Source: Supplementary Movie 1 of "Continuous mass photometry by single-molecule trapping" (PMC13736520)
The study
The authors develop a form of mass photometry, a label-free light-scattering method in which a molecule's optical contrast reports its mass. Purified proteins are tethered to small patches of supported lipid bilayer, made by photolithography and surrounded by a PLL-PEG polymer brush. No cells are present.

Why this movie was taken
It accompanies the long tracking experiments. His-tagged SARS-CoV-2 spike trimer (about 536 kDa) was added at 5 nM, captured by nickel-NTA lipids and washed within 30 s; no binding partner is described for these experiments. Single greyscale panel, apparently median-processed to reveal the weak protein signal over background; grey level is interferometric contrast, not fluorescence. The long tracking set used continuous 638 nm light at 497 Hz; the averaging and playback of this file are not stated. The dashed circle is not explained; it probably marks the bilayer patch (the text gives about 3.5 µm diameter, but the circle looks larger against the bar). Field about 6 × 6 µm, scale bar 1 µm. Printed clock in seconds, 20 s to 599 s in the usable frames.

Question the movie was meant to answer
Where is the protein signal over ten minutes, and do its position or contrast change?

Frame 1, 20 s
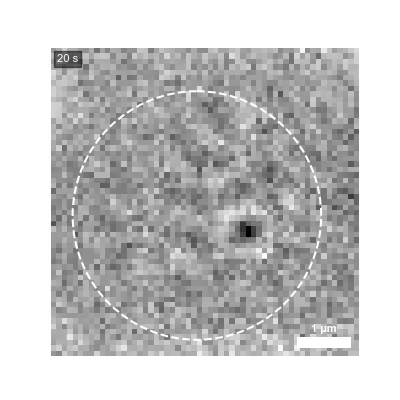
The system is a purified viral protein held on an artificial membrane: a SARS-CoV-2 spike trimer, the assembly that mediates receptor binding and fusion on the virus, is captured through its His-tags by nickel-chelating lipids. In a fluid bilayer these lipids drift sideways, so the trimer should diffuse in two dimensions with its anchors. Its three chains could each supply a tag, and gripping several lipids at once would probably slow both diffusion and release. The surrounding PLL-PEG brush resists protein adsorption and confines the lipids, so the molecule should wander inside its patch and turn back at the edge. Light scattered by the protein interferes with reflected light, giving a contrast that scales with mass; loss of a subunit or clustering should change it, while unbinding should remove it. The experiment asks whether one molecule can be followed this way for ten minutes.

At 20 s, one protein particle appears to be tethered, seen as a compact dark spot with a paler interference ring, about 1 µm from the centre of the circle and well inside it. No second spot stands out from the noise. It is probably a single trimer, but this uncalibrated frame cannot establish its mass or show that it is moving.

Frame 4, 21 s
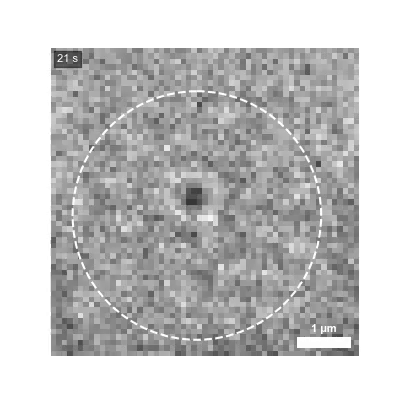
The tethered particle is mobile: its lipid anchors are probably sliding through a fluid bilayer and carrying the protein with them. Between the two clock readings the only distinct spot shifts by about 1.2 µm, from well off-centre to within roughly 0.4 µm of the circle's centre, so the particle is not stuck to the glass. If this is one random step over about a second, it implies a diffusion coefficient of a few tenths of a µm²/s, a very loose estimate but plausible for a protein held by one or several lipids. The inward direction means little, since a single thermal step can point anywhere.

The same particle moving is the simplest reading, although release of one trimer and capture of another between frames cannot be excluded. The spot's core is less dark, but noise, pixel sampling or blur from motion could explain that, so it is not evidence of a lost subunit.

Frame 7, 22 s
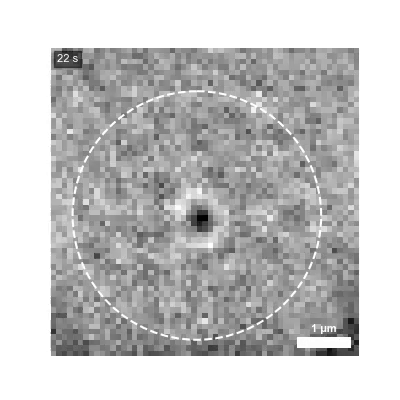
The trimer stays tethered and keeps wandering with its lipid anchors, but this step is shorter: the spot moves about 0.4 µm and now lies within about 0.1 µm of the circle's centre, compared with about 1.2 µm in the previous interval. Unequal steps are expected of thermal diffusion in a uniform fluid bilayer, so the shorter one need not mean that another His-tag has gripped a lipid. Averaging the two squared steps lowers the rough diffusion estimate to about 0.2 µm²/s, still very uncertain with two steps and a clock rounded to seconds. So far from the edge, the particle's motion says nothing yet about confinement.

The core is darker again and its interference ring clearer. This recovery argues against subunit loss as the cause of the fainter spot at 21 s; less motion blur, noise or pixel sampling could explain it. No second particle is seen arriving, so clustering is not indicated.

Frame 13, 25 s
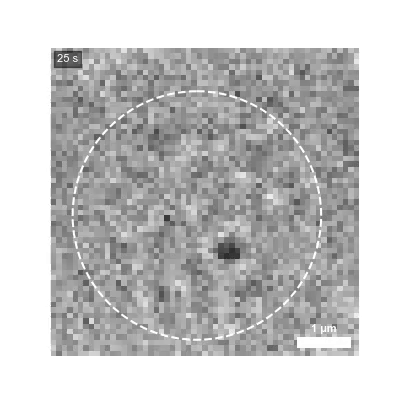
The trimer stays tethered and keeps roaming on its lipid anchors, doubling back rather than drifting steadily. By 24 s the spot has gone about 0.9 µm to one side of the centre, and a second later it is about 0.9 µm out on a roughly opposite side, a step near 1.6 µm. The net shift of 0.8 µm therefore hides at least 2.5 µm of travel. Pooling all steps since 20 s gives roughly 0.25 µm²/s, close to the earlier estimate, so one fluid-bilayer diffusion rate can still explain both short and long steps. The trimer has not been seen near the edge, so confinement remains untested.

The core was dark and ringed at 24 s but is paler and slightly stretched now, probably because the protein moved during averaging; a lost subunit is not needed to explain it. A faint second feature at 24 s is absent at 25 s, so it may be residue from the median processing or a briefly visible lighter particle, and does not show lasting capture or clustering.

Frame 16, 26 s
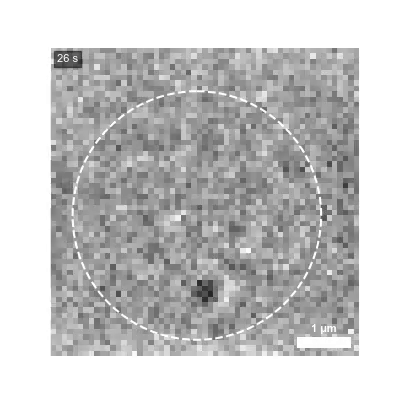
The trimer is still tethered and mobile, and its lipid anchors have now carried it outward, to the farthest point from the centre seen so far. The spot moves about 0.9 µm in roughly a second and sits about 1.4 µm from the circle's centre, compared with 0.9 µm before. This step alone corresponds to about 0.2 µm²/s, in line with the pooled estimate, so the membrane and its grip on the protein need not have changed.

About 0.9 µm still separates the particle from the dashed line. If the bilayer is instead the 3.5 µm patch given in the text and shares that centre, its edge would be only about 0.3 µm away. The next steps could therefore begin to test confinement, but no turning back has been seen yet.

The core stays similarly dark and is rounder, which fits the earlier stretching being motion blur and gives no sign of subunit loss or clustering. The paler fringe is stronger on one side, probably from noise or background processing.

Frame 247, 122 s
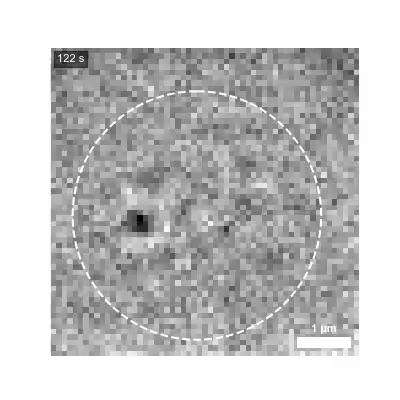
A trimer is on the fluid membrane after another 96 s, but the protein signal was not continuous. At 57, 59 and 60 s no spot stands out inside the circle; by 61 s one of normal darkness is back, about 0.7 µm from the last position at 56 s. The trimer may have stalled, because a median background absorbs features that do not move [PMC8490154], or it may have let go and been replaced. The movie cannot tell, so identity is not secure across this gap, although the wash makes replacement less likely.

The patch border probably confines the protein. At about 0.25 µm²/s a free molecule would typically have gone about 10 µm, yet wherever it was found it stayed within about 1.9 µm of the centre. At 117 s it reached about 1.8 µm and then moved inward, roughly where a 3.5 µm patch would end. It still covers about 1.8 µm between 121 and 122 s, so the membrane has stayed fluid.

The core is darker than at 26 s but varies as much between neighbouring seconds, so mass change is not indicated. A strong scatterer of inverted contrast at 54 s, gone by 55 s, was probably a larger particle passing in solution. A paler second spot at 116 s lies 0.8 µm from the first, too far apart to be likely blur of such a compact core; a brief lighter particle or background residue could explain it.

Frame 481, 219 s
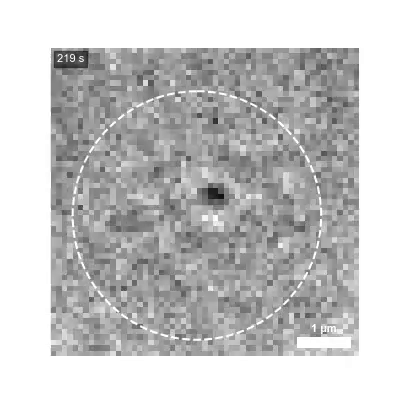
The trimer is still tethered and still sliding with its lipid anchors 97 s later, and the signal was found at every time checked since 122 s, so neither its hold on the membrane nor the bilayer's fluidity has visibly failed. Between 213 and 219 s its steps pool to about 0.4 µm²/s, but the whole interval gives about 0.27, as before. That burst is therefore within chance, and faster motion from a lost His-tag contact is not indicated.

The case for confinement is stronger. At 213 s the protein lay about 1.8 µm from the circle's centre, about as far out as at 117 s, then turned inward; it is now about 0.5 µm out. It has gone no farther than about 1.9 µm in this interval, whereas free diffusion would typically have carried it well over 10 µm since 20 s. The patch border, where lipids meet the polymer brush, probably lies near this radius, inside the dashed line.

The core remains dark, within the earlier spread, giving no sign of subunit loss. Faint patches at 213 and 219 s are no stronger than the background fluctuations of the patch, and no second particle persists.

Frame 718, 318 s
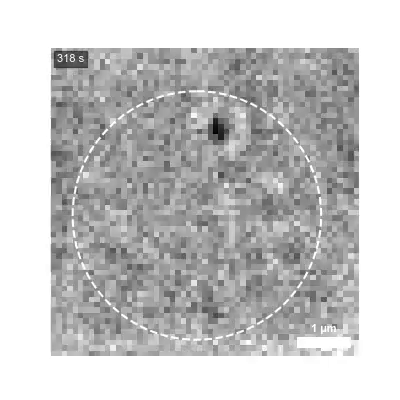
A trimer remains held on the fluid bilayer, and the signal has been found at every time checked since 61 s, more than four minutes. In other work a lone nickel-NTA group releases a His-tag at roughly one per second, and chelators with several such groups hold far longer [PMC7083852]. Several contacts therefore probably share the load here, rebinding one at a time, although they cannot be counted.

The protein's longest pause so far came near the border. At 295 and 296 s it lay about 1.8 µm from the centre, shifted less than 0.1 µm between those times and faded to between half and two-thirds of its usual darkness; by 298 s it had moved 1.3 µm and was dark again. It probably stuck briefly at the edge, where median background removal would absorb part of a nearly still particle, so the fading need not mean a lost subunit. At 313 s it again lay about 1.8 µm out, barely moved by 314 s, then turned inward. Chance could still produce such short steps.

Steps between 311 and 318 s pool to about 0.3 µm²/s, close to the first estimate, so neither anchor drag nor bilayer fluidity has measurably changed. At 318 s the trimer is about 1.65 µm out with a dark, slightly stretched core, giving no sign of subunit loss or clustering.

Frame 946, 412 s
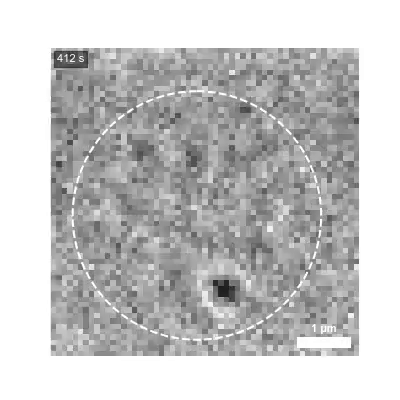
The trimer remains tethered and mobile six and a half minutes after the first frame, so its grip on the nickel lipids and the membrane's fluidity have both lasted. Since 318 s it has changed sides of the patch, ending almost 3 µm away and about 1.5 µm from the circle's centre. Some of that crossing came quickly, with about 2.2 µm covered between 410 and 412 s. This is within reach of ordinary diffusion and shows no lasting obstacle along that route.

Steps from 406 to 412 s pool to about 0.24 µm²/s and the whole interval to about 0.3, so anchor drag shows no trend. At 379 s the protein reached about 2 µm from the centre, its farthest so far, before coming back. The border is therefore not exactly at 1.8 µm, or not perfectly circular, but the protein stayed inside the dashed line.

The core is compact again, with a clear ring, and its darkness is within the earlier range. It was paler at 351 s, about 1.8 µm out, and had recovered by 354 s, which again argues against subunit loss. At 358 s a disturbance of the whole image hides the protein and says nothing about the membrane. A fainter spot 0.7 µm away at 407 s was gone by 409 s; background residue or a brief lighter particle could explain it.

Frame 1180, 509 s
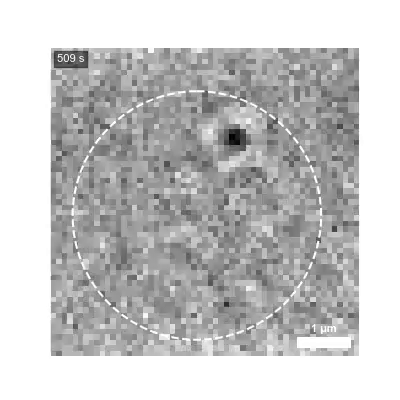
The trimer is on the membrane more than eight minutes after the first frame, and it is probably sampling its whole patch every few seconds. Steps between 503 and 509 s again pool to about 0.25 µm²/s, and the whole interval gives a similar value, so neither anchor drag nor lipid fluidity has measurably changed. At that rate, a molecule in a patch about 3.5 µm wide loses memory of its position in roughly 4 s. Its shift of almost 3 µm since 412 s therefore carries no directional meaning.

A uniform patch has half its area beyond about 1.3 µm from the centre, so frequent visits there, including 1.6 µm now, need no attraction to the edge. At 437 s the protein was about 2 µm out and by 438 s had come inward; at 504 s it reached about 1.75 µm and was almost central by 506 s. Both support a reflecting lipid border.

The core stays within its earlier contrast range, with no sign of subunit loss. At 425 s no spot stands out clearly, but by 426 s a dark one is back; a brief stall absorbed by the background is possible, and so is an exchange of molecules. A faint patch at 506 and 507 s disappears by 508 s; it may be processing residue or a lighter, briefly bound particle, not evidence of clustering.

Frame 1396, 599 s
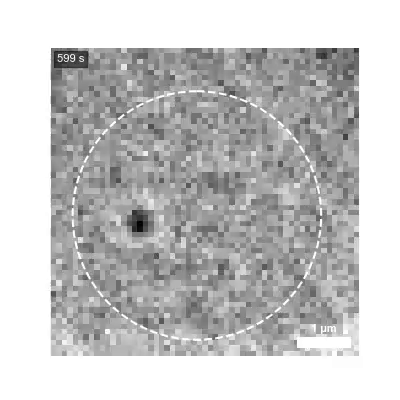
A trimer remains held by the nickel lipids and free to roam nearly ten minutes after the first frame, and the signal was found at every time checked since 509 s. Its multivalent grip and the membrane's fluidity have not visibly failed. From 593 to 597 s it takes steps of about 0.5 µm or less, then covers about 2.2 µm by 598 s and 1.2 µm by 599 s. Pooled, these give about 0.28 µm²/s, so one diffusion rate still suffices; that long step is uncommon but within chance. It now lies within about 1.4 µm of the centre, and earlier in the interval it turned inward after reaching about 1.8 µm at 528 s, as expected of a border.

At 527 and 595 s a much stronger scatterer of inverted contrast appears while the trimer stays dark elsewhere, and each time it is gone within about a second. These are probably larger particles passing through solution at another height, which changes the interference phase, so they give no evidence of capture or clustering.

The trimer's core is paler at 527, 595 and 598 s but dark again now. Across the ten minutes its average darkness changes by no more than a few per cent, so no lasting loss or gain of a subunit is seen. Single-molecule identity remains inferred.

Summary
A purified spike trimer is captured through its His-tags by nickel-chelating lipids and moves sideways with them in a fluid bilayer patch. The polymer brush resists adsorption and should keep the lipids, and so the protein, inside. One particle, probably one trimer, is found in all but five of 466 images checked, about every 1.2 s from 20 to 599 s. It is absent at 57, 59 and 60 s, unclear at 425 s and hidden by a disturbance of the image at 358 s. It wanders without a preferred direction. Steps over 1.2 s give about 0.3 µm²/s, with no trend from minute to minute; allowing for reflection at the border raises this to roughly 0.45. The mean squared displacement stops growing after several seconds, at about 3 µm², as expected for a disc about 3.5 µm across. The protein is rarely beyond 1.9 µm from the centre and turns inward near there, as after 117, 213, 313 and 504 s. The patch border therefore very probably confines it. No second particle lasts; strong inverted scatterers at 54, 527 and 595 s are each gone at the next check.

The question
The movie answers the position part clearly. When visible, the protein signal stays inside the circle and moves continually, spread almost evenly over the central 1.7 µm radius and thinning out beyond. The contrast part is answered for large changes. Darkness varies by about 13% between images, but its average drifts by only 2 ± 2% over ten minutes, so lasting loss of one of three chains, or pairing, is not seen. It fades mainly near the edge, as at 295–296 s, and recovers. Absolute mass is uncalibrated here. Continuity of one molecule is not proven, because of the gap at 57–60 s.

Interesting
1. The trimer diffuses more slowly than lipid dye (2–3 µm²/s, [PMC4704007]) or biotin-anchored streptavidin (1.3 µm²/s, [PMC8490154]) in other supported bilayers. Diffusion can fall in proportion to the number of linked anchors [PMC6023006], so several nickel lipids per trimer is a fair guess. Confidence is moderate at best; lipid composition and drag near the glass also matter. Tracking the 497 Hz data, with one-tag proteins, varied nickel-lipid density and imidazole, would test it.

2. The trimer pauses and pales near the border at 295–296 s and hardly moves there from 313 to 314 s. Brief sticking to edge lipids or polymer is possible, but positions do not pile up at the rim and steps starting near it are not shorter on average, so reflection dominates. Maps from many trimers, aligned to labelled lipid, would measure any sticking.

3. The signal vanishes for about 4 s around 57–60 s and returns at normal darkness. A stalled trimer erased by median processing, or exchange for another, could explain it; neither is shown. Raw images without background subtraction would separate them, and would also show whether faint companions (24, 116, 407 s) are real proteins.

